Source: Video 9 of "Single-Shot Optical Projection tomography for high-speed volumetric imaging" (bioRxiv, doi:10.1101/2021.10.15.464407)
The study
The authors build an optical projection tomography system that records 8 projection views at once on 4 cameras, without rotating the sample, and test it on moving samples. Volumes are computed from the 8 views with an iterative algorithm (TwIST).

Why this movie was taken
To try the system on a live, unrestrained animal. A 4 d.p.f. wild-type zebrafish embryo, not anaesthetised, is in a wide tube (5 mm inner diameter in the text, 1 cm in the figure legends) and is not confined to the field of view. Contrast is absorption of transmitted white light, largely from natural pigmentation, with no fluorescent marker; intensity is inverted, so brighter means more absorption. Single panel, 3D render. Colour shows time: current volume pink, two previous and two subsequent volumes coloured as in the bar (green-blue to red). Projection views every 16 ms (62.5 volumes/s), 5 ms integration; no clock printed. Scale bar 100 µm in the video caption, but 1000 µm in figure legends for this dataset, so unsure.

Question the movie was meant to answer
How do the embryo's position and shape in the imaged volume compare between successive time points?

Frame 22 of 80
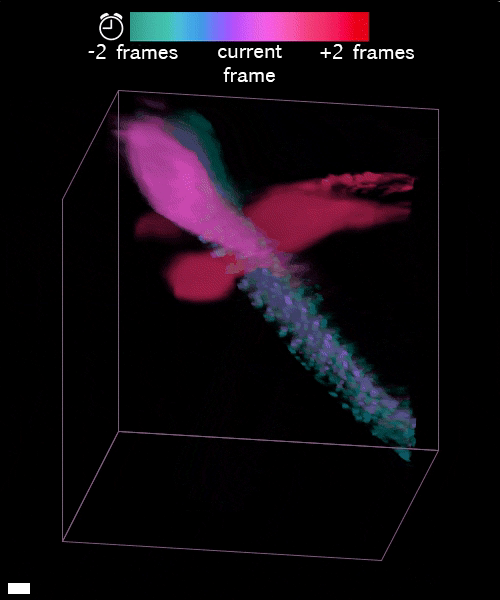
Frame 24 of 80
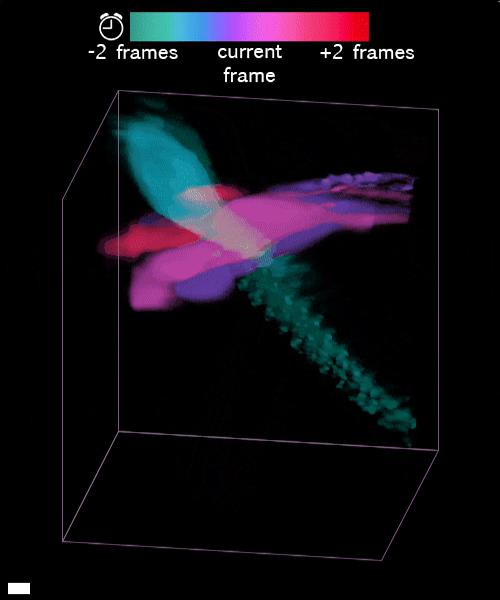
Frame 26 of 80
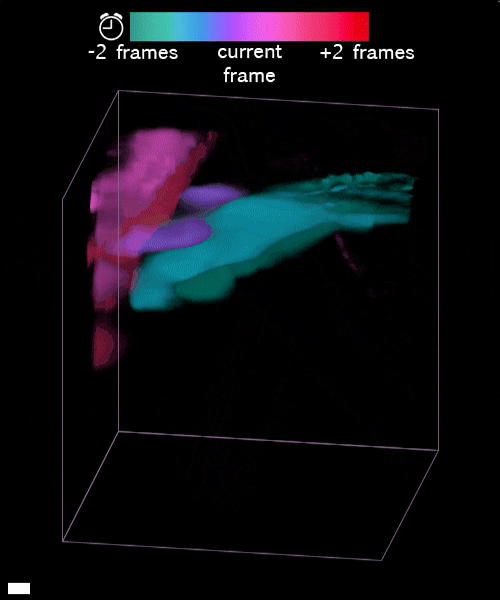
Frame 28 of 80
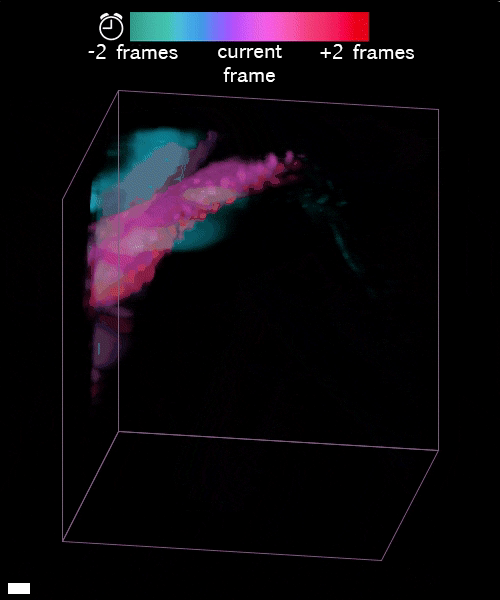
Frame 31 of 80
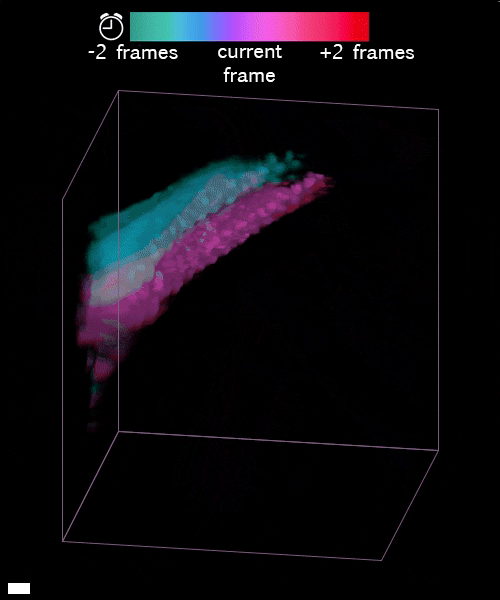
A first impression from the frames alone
Large posture changes come as pairs about 3-5 volumes apart, separated by longer quiet spells. Seen: large reorganisations appear near volumes 24 and 27, 44 and 47-48, and 69-70 and 73. That is about 50-80 ms within a pair, if volumes are consecutive, against roughly 300 ms or more between pairs. In the first two pairs the projected turn continues in the same sense after only a partial swing back. Established: a standard C-start is one large bend followed by an opposite counter-bend. Inference: these may be two-step turns, repeated motor commands, or a second turn triggered by feedback such as wall contact or flow. The first turn (volumes 10-16) has no clear second large bend, so the pattern is not universal.

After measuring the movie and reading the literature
Bursts are real; pairing of turns is doubtful
One young zebrafish moved in four short bursts separated by calmer spells, but whether each burst holds exactly two big posture changes depends on how it is measured, and ordinary swimming turns filmed only every 16 ms could look the same.

The decisive test, which side the body bends and when, cannot be run on these movies, and the test of whether the pairing survives a second rendering and a second measure came out against it.

A four-day-old zebrafish, awake in a wide tube, was imaged every 16 ms for 1.3 s. The first reader saw large posture changes in pairs with long rests between. Video 9 overlays five volumes per frame, so I measured change in Videos 6 and 7, clocked renderings of the same acquisition.

Four of four bursts are real, starting near 176, 384, 704 and 1104 ms, and the two renderings agree on the overall time course (Spearman 0.93). Quiet spells last about 60-160 ms; the 300 ms figure is onset to onset.

The pairing is weaker. In Video 7 by image correlation the two largest changes are 32, 48, 64 and 64 ms apart, so three of four bursts fit 48-80 ms. With overlap instead of correlation this falls to two of four. In Video 6 the pairs in the second and third bursts move (400/512 and 784/848 ms by correlation), partly because frames are missing there. The reader's third-burst pair comes out on top in one of four combinations. The number of peaks changes with threshold, and shuffled bursts give such gaps in at least three of four bursts 29% of the time.

A turn continuing in the same projected sense after a swing back is readable in one of three named pairs (second burst). The third burst reverses heading, but its axis is unreadable midway; the fourth is mostly outside the field.

Ordinary turning bouts are sufficient to explain this. Published work gives a 59 ms first cycle and about 45 ms later ones, in bouts of about 250 ms separated by pauses. A simulated bout sampled at 16 ms nearly always gives two peaks 2-5 volumes apart, yet its commonest gap is 2, and the observed 3-of-4 at 3-5 would arise in about 15% of cases. So it is compatible, not proved. Blur, truncation and faulty reconstruction also shape the peaks: at 192 ms one rendering shows a doubled body and the other almost nothing, and the authors name two volumes of the third burst as blurred.

Seen: bursts and changes of pose. Untested: bend side, motor commands, wall or flow. The source paper shows the third burst (Figure 9) and measures none of this. The claim is limited to one fish, one recording, four bursts. Verdict: real bursts, fragile pairing, most likely normal bouts undersampled.

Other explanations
1. Two turn commands in the same direction, probability 0.10. For: B, 1 of 3 pairs, advances twice in one projected sense; D has a lull. Against: bend side never recovered; pair identity changes with rendering. Untested.
2. Second turn triggered by wall or flow, 0.05. For: tube 5-10 mm wide. Against: nothing in the movies shows wall or flow. Untested.
3. Apparent steps from blur, truncation and reconstruction, 0.20 as the main source of the two-peak look (not of the bursts). For: peaks shift between renderings and metrics; at 192 ms Video 7 shows a doubled, streaked body and Video 6 almost nothing; the paper names blurred volumes 3 and 7 of Figure 9, that is 720 and 784 ms if volume 1 is 688 ms (my alignment). Against: the fish ends each burst in a new pose.
4. Dropped or reordered volumes in the source: unlikely, the printed clock is regular and cameras hardware triggered.

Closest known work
Nearest, PMC3752323 (opened, passages): larval turns and forward swims cycle by cycle. Same: large first bend, next beat after about 59 ms. Differs: tail tracking resolves the beats; later cycles are symmetric; mean phototaxis turn 39 degrees. 
PMC4489106 (opened, passages): 500 fps, bouts of about 250 ms separated by pauses, an example turning bout with four cycles. Same: bout and pause structure. Differs: quasi-2D, no pairing claim.
PMC5466685, PMC12858796, PMC4713831: search abstracts only, not opened.
Left as new: nothing established; same-side double turns would be, if shown. Six searches found no direct match, which is not proof of absence.

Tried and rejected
Video 9 frame differences as a test: each frame mixes five volumes. Hue separation of layers: overlaps mix hues. Plain decaying sinusoid sampled at 16 ms: 3% to 100% in the 3-5 volume window depending on frequency, so uninformative. Model with published periods: compatible but its commonest gap is 2 volumes. Videos 3 and 5 as controls: confined fish, moving viewpoint or rotated tube. Second metric and second rendering: pair identity did not hold. Centreline curvature: not attempted, truncated and blurred volumes.

